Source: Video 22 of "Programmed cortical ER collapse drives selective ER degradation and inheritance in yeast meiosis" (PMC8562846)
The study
The authors film diploid budding yeast (SK1 strain) placed in sporulation medium, where one cell goes through meiosis and forms spores inside itself. They follow the ER with fluorescent tags and test which factors affect its shape, inheritance and breakdown.

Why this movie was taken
It follows Atg40, a known ER-localized receptor for autophagy, in a living cell. Green is Atg40 tagged with three GFPs (Atg40-3xGFP). Magenta is mKate-Spo20(51-91), a marker used to follow the prospore membrane, the new membrane that grows to enclose each future spore. No drug or mutation is mentioned for this cell. Single panel, wide-field fluorescence at 30°C, one frame every 20 min for 18 h (the legend of the matching still figure says 10 min, but the printed clock fits 20 min). The matching stills are projections of the three central planes. Scale bar 2 µm. The last frame is almost black; the paper does not say why.

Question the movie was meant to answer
Where is the Atg40 signal, does its brightness change over time, and how does this relate to the prospore membrane?

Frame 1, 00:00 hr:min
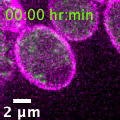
This diploid yeast cell, starved in sporulation medium, is due to copy its DNA, divide its nucleus twice and pack the four products into spores inside its own body. In meiosis II, prospore membranes normally start at the spindle pole bodies, grow around each nuclear lobe and close, so whatever stays outside is left to the mother cell. The ER, made of the nuclear envelope plus tubules and sheets under the plasma membrane, must therefore be inherited or discarded. Atg40 sits in the ER membrane and binds Atg8, which links pieces of ER to forming autophagosomes bound for the vacuole. The movie asks when and where Atg40 accumulates relative to prospore membrane growth.

The cell has not begun building spores: the Spo20(51-91) probe, which binds acidic lipids, outlines the mother's plasma membrane, with only a weak haze inside and no internal rings or cups. Neighbouring cells look the same. Atg40 is scarce, barely above the cytoplasmic background, with a few faint patches near the cortex that could be cortical ER or autofluorescence. A dimmer region toward one end is possibly the vacuole. The cell is probably before meiosis II, but without a nuclear marker its exact stage is unknown.

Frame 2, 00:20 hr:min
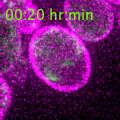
The cell has still not started building spores. Spo20(51-91) remains on the mother's plasma membrane, with no cup or ring inside. Its rim looks thicker and brighter, perhaps because more probe has been made or bound there, but a small focus change would look the same, and one frame cannot separate them.

Atg40 is still scarce. The patch beneath the plasma membrane, beside the dim region, has kept its place for 20 min, so it is unlikely to be noise. It could be a stretch of cortical ER holding a little receptor, although autofluorescence remains possible. A weaker spot now lies deeper, at the edge of the dim region. If that region is the vacuole, as its persistence at the same end of the cell suggests, the spot could be ER or an autophagic structure touching it, but it is too faint and too new to call ER-phagy. There is no cell-wide rise in Atg40 yet.

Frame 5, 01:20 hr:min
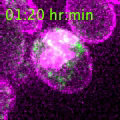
The cell has entered spore building, which places it in meiosis II. Spo20(51-91) showed no internal membrane at 00:40, then three compact patches at 01:00, probably young prospore membranes starting at spindle pole bodies (a fourth may be out of focus). By 01:20 they have expanded into a crowded mass filling about half the cell; stacked membranes and out-of-focus light hide the separate cups and whether any have closed. The mother's plasma membrane dimmed sharply over the last 20 min while a neighbour's did not, so probe has probably redistributed onto the new membrane, which secretory vesicles are known to build.

Atg40 has nearly doubled cell-wide since 01:00. About 60% of its light now lies over the prospore mass, as haze and small bright spots, with one strong patch beside the mass near the cortex and several spots toward the probable vacuole. ER lying around and between the young membranes would look like this, as a general ER marker does at this stage in another cell of the study; projected light cannot show which side of the membranes it is on, and autophagosomes are not resolved. The earlier cortical patch had given way to several others by 00:40, and the deeper spot had vanished, so neither was a fixed structure.

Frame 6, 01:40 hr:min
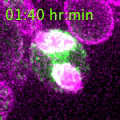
The cell is now separating its future spores, probably during anaphase II. The single Spo20(51-91) mass has resolved into two groups at opposite ends, presumably carried apart with the nuclear lobes. Each group may hold more than one overlapping prospore membrane, and closure cannot be judged. The mother's plasma membrane has lost nearly all its probe, supporting redistribution onto the new membranes.

Atg40 has risen steeply and moved inward. Scattered patches have given way to a bright band between the groups, with strong overlap on their inward-facing sides and little signal at parts of their outer ends. Cortical ER carrying Atg40 has probably detached and gathered centrally, though new receptor loading onto ER already there would look similar. The band lies outside the prospore membranes, positioned to be left behind; projected light makes the overlap ambiguous.

One group now occupies the end I called the probable vacuole, so that assignment is doubtful. Delivery to a vacuole is not visible.

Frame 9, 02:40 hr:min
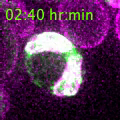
The cell is lengthening its prospore membranes and pressing them against its periphery. The Spo20(51-91) groups have changed from compact ovals into elongated bodies bordering a large rounded region with little of either marker. Most reshaping came by 02:20. One group shows two dim interiors running side by side from 02:00, probably two neighbouring tubular prospores; the same paired shape appears in another cell of the study. Closure still cannot be judged. The rounded region is a better vacuole candidate than the end I named earlier; an expanding vacuole could push the prospores outward.

Atg40 reaches its highest level of the movie at 02:00–02:20, about three times that at 01:00, though near-saturation makes this a minimum. It left the central band by 02:00, skirted a second, smaller dim region, then compacted into a wedge between the groups that shrank by 02:40. A thin, patchy cortical arc persists. Atg40 now overlaps the prospore membranes almost throughout, including outer ends that had little at 01:40. This weakens my picture of simple exclusion: ER carrying Atg40 may have entered prospores, or may lie squeezed around them, and the projected signal cannot decide. If the rounded region is vacuole, its lumen shows no clear Atg40 build-up, so bulk delivery is not yet evident.

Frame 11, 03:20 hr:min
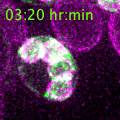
The cell has rounded its future spores into four separate bodies, probably because the prospore membranes have closed. In budding yeast, prospore membranes are known to round up and close at the end of meiosis (PMC10890087), though no closure marker confirms it here. Most of the change came by 03:00: the two elongated groups became four bodies, two from each, arranged around the large dim region, with Spo20(51-91) bordering clearer interiors and brightest where neighbours meet.

Atg40 now appears as granular signal inside at least two prospores, away from their rims, which favours inheritance of some Atg40-bearing ER, although out-of-focus light could contribute. The wedge between the groups has gone, but Atg40 patches remain outside, between prospores and the mother's cortex. Both markers look less saturated, perhaps through spreading, turnover or bleaching. The probable vacuole's lumen has darkened, so bulk delivery of Atg40 still isn't evident.

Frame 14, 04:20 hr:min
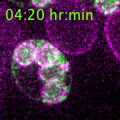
The cell is holding four prospores in place while they mature, and both markers are fading. The bodies keep their arrangement and look rounder, with Spo20(51-91) now a granular rim around each, consistent with closed membranes. The near-saturated junctions between neighbours had mostly faded by 04:00. The plasma membrane of a non-sporulating neighbour has dimmed at a similar pace since 03:00, so bleaching could account for much of the probe loss without any change in the prospore membranes.

Atg40 has fallen by about a quarter in the hour, through unknown shares of degradation and bleaching. At 03:40–04:00 it forms a ring at the rim of the prospore next to the end one, coinciding with Spo20(51-91). Probe-rich areas elsewhere carry little Atg40, so this is not leaking light; it could be ER lining the inside of that prospore or wrapped around it. Fine signal remains within the prospores, while the clearest Atg40-rich patch stays outside them, near the cortex, alongside the thin peripheral arc, probably ER left in the mother. A probe-rich, Atg40-poor clump has persisted beside that patch since 03:40, possibly leftover membrane.

The probable vacuole remains dark and distinct, so there is no sign it has lysed. Its acidity partly quenches GFP, so slow delivery of Atg40 cannot be excluded.

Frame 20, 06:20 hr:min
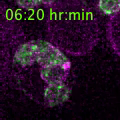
The spores and the mother's leftover cytoplasm are losing Atg40 together. The patch between the prospores and the mother's cortex, still distinct at 05:00, had shrunk by 05:40 and merged into general granularity by 06:20, and the peripheral arc thinned until faint. Both fell to a little under half in two hours, but the four spores fell to between a third and three-fifths, so maternal Atg40 is not clearly being removed faster than inherited Atg40. The cell as a whole loses about 13% every 20 min, with no sudden step. Such a steady fade is what repeated exposure would give, so degradation of mother ER is possible but not shown. Atg40 in the spores now concentrates into a few brighter spots, some of which shift between frames; whether these are inherited ER or autophagic structures is unresolved.

Spo20(51-91) lost its continuous rims, mostly between 05:00 and 06:00, although the four bodies stayed put and faint outlines remain. Its signal halved over the two hours, as did that of a non-sporulating neighbour's plasma membrane, so bleaching explains most of the loss. Spore-wall building, which is known to include lysis of the outer prospore membrane (PMC10890087), might contribute. The probe-rich clump meanwhile kept its brightness, so it resists bleaching or keeps gaining probe. The probable vacuole remains dark; lysis cannot be judged without a vacuole marker.

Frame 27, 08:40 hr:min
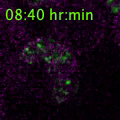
The maturing spores are losing most of their remaining Atg40, and what persists is now in a few compact foci instead of a fine granular network. The cell-wide loss is smooth, about 14% every 20 min, much as in the previous two hours. It is nevertheless uneven between spores: the one between the clump and the end spore was nearly empty by 08:00, while its neighbours kept patches. One focus, at the edge of the end spore, has persisted since 06:20 and became more compact by 08:00. It could be concentrated inherited ER or an autophagic structure; without an Atg8 or vacuole marker this is a guess. A thin Atg40 arc at the mother's margin beside the end spore is still visible from 07:20 to 08:20, so a little receptor remains outside the spores. Bleaching probably drives the common fade, with turnover a possible addition in the emptier spore.

Spo20(51-91) no longer outlines the spores by 08:40. The clump outside them held until 07:00, dropped by about a third at 07:20, and by 08:40 has only about a fifth of its earlier contrast, although a weak signal stays at its place. Loss of probe, degradation of leftover material after vacuolar lysis, or a focus change would all fit. In other work, lysis abruptly clears material left outside the spores (PMC6711709); no such abrupt loss of Atg40 is seen here.

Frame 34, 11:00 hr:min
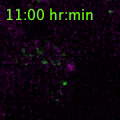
The spores keep losing Atg40 gradually, down to a few foci. The end spore's fine signal has almost gone, yet its compact focus persists with only a slight shift. Such uneven loss is hard to explain by uniform bleaching alone and suggests a concentrated or protected pool, though a stable autofluorescent body is possible. In the spore at the opposite end, the remaining Atg40 forms a broken arc around a dim centre, perhaps ER around a nucleus or small vacuole. Atg40 fades in a neighbouring cell too, so bleaching still contributes.

The mKate signal at the cell margin, between the end spore and the next, has recovered. It lies where the earlier clump dimmed, within a few tenths of a micrometre, and has the same width, so this is probably one deposit. It brightened by 09:20 to about half its 07:00 contrast and has since held there, while membrane probe in neighbours kept fading. Bleaching cannot create a gain: either the deposit moved out of focus and back, or probe-bearing membrane or cleaved mKate, which resists vacuolar proteases, collected there. Its steadiness could also mean autofluorescence. A smaller spot on the opposite spore's rim disappeared after 10:40.

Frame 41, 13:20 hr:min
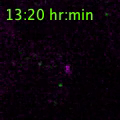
The spores have lost nearly all detectable Atg40, and little else has changed. The broken arc in the far spore weakened from 11:40 and was barely traceable by 12:40, so whatever ER it marked now carries little visible receptor. The cell-wide fade continues at about 14% every 20 min, much as in the preceding hours, which fits bleaching without fresh Atg40 synthesis, with or without turnover. It does not show that the ER itself has gone; that would need a second ER marker.

The end spore's compact focus persists, though dimmer. Its shift matches that of the mKate patch and of a similar focus in a neighbouring cell, so the field drifted and the focus is effectively fixed. Such a body could be a protected Atg40 pool or autofluorescence. The brightest spot left beside the former arc now has comparable signal in both channels, which makes autofluorescence more plausible there.

The mKate patch holds its place and its brightness at the cell margin, separate from the Atg40 focus, while membrane probe elsewhere has sunk to background. A trapped or protease-resistant mKate deposit that is refilled or hard to bleach would behave this way, as would autofluorescent material; its identity remains a guess.

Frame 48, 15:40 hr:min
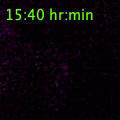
The spores, now probably in late maturation or dormancy, keep only traces of Atg40, and the last bright deposits are fading. The end spore's compact focus stayed strong through 14:40, then fell to less than half by 15:40, still clearly detectable and without relocating beyond the cell's slight drift. In the far spore, the remains of the arc were visible at 14:00; since 15:00 only two tiny specks have held their places. There is no renewed Atg40 accumulation.

The mKate-bearing patch at the cell margin remained strong at 14:00, then shrank and broke up, leaving a faint smudge. If it was a protease-resistant deposit, as I suggested, it was not permanent.

The two deposits, in different places, dimmed over the same period, and the neighbour's Atg40 focus also weakened. The mKate patch had held steady for hours before, so bleaching alone does not explain its sudden drop; a shared cause such as focus drift is more likely than a new degradation step, although real dispersal could contribute. The weak signal no longer reports spore outlines or ER structure, so it cannot show that either has been lost.

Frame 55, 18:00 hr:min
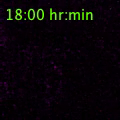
The spores show no new biological step: no fresh Atg40 accumulates, and the last traces flicker around the detection limit. The end spore's Atg40 focus is brighter again at 16:00, recurs in its place until 17:40, and is undetectable at 18:00; such flicker points to focus. One far-spore speck also lasts until about 17:20. The faint mKate signal along the cell margin comes and goes without net gain. The neighbour is nearly dark by 18:00 too, so bleaching or focus loss could explain the final blank without any last-minute degradation.

Overall, this cell shows a pulse of Atg40: scarce before prospore membranes appear, rising steeply from 01:00 to 02:00 as they grow, forming a band between the separating groups at 01:40, and brightest at 02:00–02:20 as they elongate. From about 04:00 the signal falls by a nearly constant 14% every 20 min, as bleaching would make it fall. The rise would suit ER-phagy of ER left outside the spores, but some Atg40 apparently entered spores, vacuolar delivery was never visible, and the decline does not measure degradation. The darkness means no detectable receptor, not absence of ER or death of the spores.

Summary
This starved diploid yeast cell builds four spores within itself, so its ER must be inherited or left in the mother. At 00:00, Spo20(51-91) marked only the plasma membrane and Atg40 was scarce. Prospore membranes appeared at 01:00, and Atg40 had nearly doubled by 01:20. By 01:40, the membranes formed two groups, probably during anaphase II. Atg40 bridged them, consistent with Atg40-bearing ER gathering away from the cortex; a general ER marker gathers between the groups at this stage in another cell of the study. Atg40 was brightest at 02:00–02:20. The prospores elongated as side-by-side pairs by 02:20–02:40 and rounded into four bodies by 03:00–03:20, suggesting closure. Atg40 then appeared both inside prospores and in the surrounding mother cell, and the two pools faded at similar rates between 04:20 and 06:20. Atg40 inside the spores fell to a few foci by 11:00; the last focus recurred until 17:40. Atg40 is known to link ER to autophagosomes, so its pulse fits ER-phagy of leftover ER, but autophagosomes and vacuolar delivery were not visible. From 04:00 to 13:20 the signal lost a nearly constant 14% every 20 min, which bleaching could largely explain.

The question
The movie answers this partly. Atg40 rises clearly: faint until 01:00, brighter at 01:20, and about three times the 01:00 level at 02:00–02:20, with near-saturation hiding the true height. Its rise accompanies prospore membrane growth, at the movie's 20-min resolution. At 01:40, Atg40 lies between the groups and overlaps their inward-facing sides, while parts of the outer ends have little. By 04:20, patches and a thin cortical arc lie outside the four prospores, with finer signal apparently inside, and at 03:40–04:00 one prospore carried a ring of Atg40 at its rim. Atg40 is therefore enriched in patches outside without being strictly excluded. Projection blurs inside from outside. The later decline is real in the images but not a measure of degradation: it has no abrupt step, and Spo20(51-91) fades in this cell as fast as in a non-sporulating neighbour. The dark 18:00 frame cannot show ER loss.

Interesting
1. Atg40 may rise with the meiotic programme, not starvation alone. At 04:20, other sporulating cells carry Atg40, while adjacent cells without prospores show little. Other work reports Atg40 upregulated during gametogenesis (PMC13720134). Moderate confidence, from few cells here. Test: block meiotic progression by withholding Ndt80, then induce it while measuring Atg40-3xGFP and its mRNA.

2. Atg40 at 01:40 favours the inward-facing sides, where growing prospore membranes normally have their open mouths. In one group the inner third was about twice as bright as the outer third. ER there may be held out or prevented from entering. Moderate confidence in the asymmetry, low in the mechanism. Test: image Atg40 with a general ER marker and a leading-edge marker such as Don1 at high resolution, then disrupt the leading edge.

3. The probe-rich clump outside the spores (from 03:40, dimming to 08:40) and the late patch (09:00 to about 15:40) lie within a few tenths of a micrometre of each other and have the same width, so they are probably one deposit. It held its brightness from 09:20 to 14:00 while membrane probe in neighbours bleached away. It could collect surplus membrane or protease-resistant mKate, or be autofluorescent. Moderate confidence in one site, low in its nature. Test: full z-stacks, untagged cells, a vacuole marker and protease-deficient *pep4* cells.

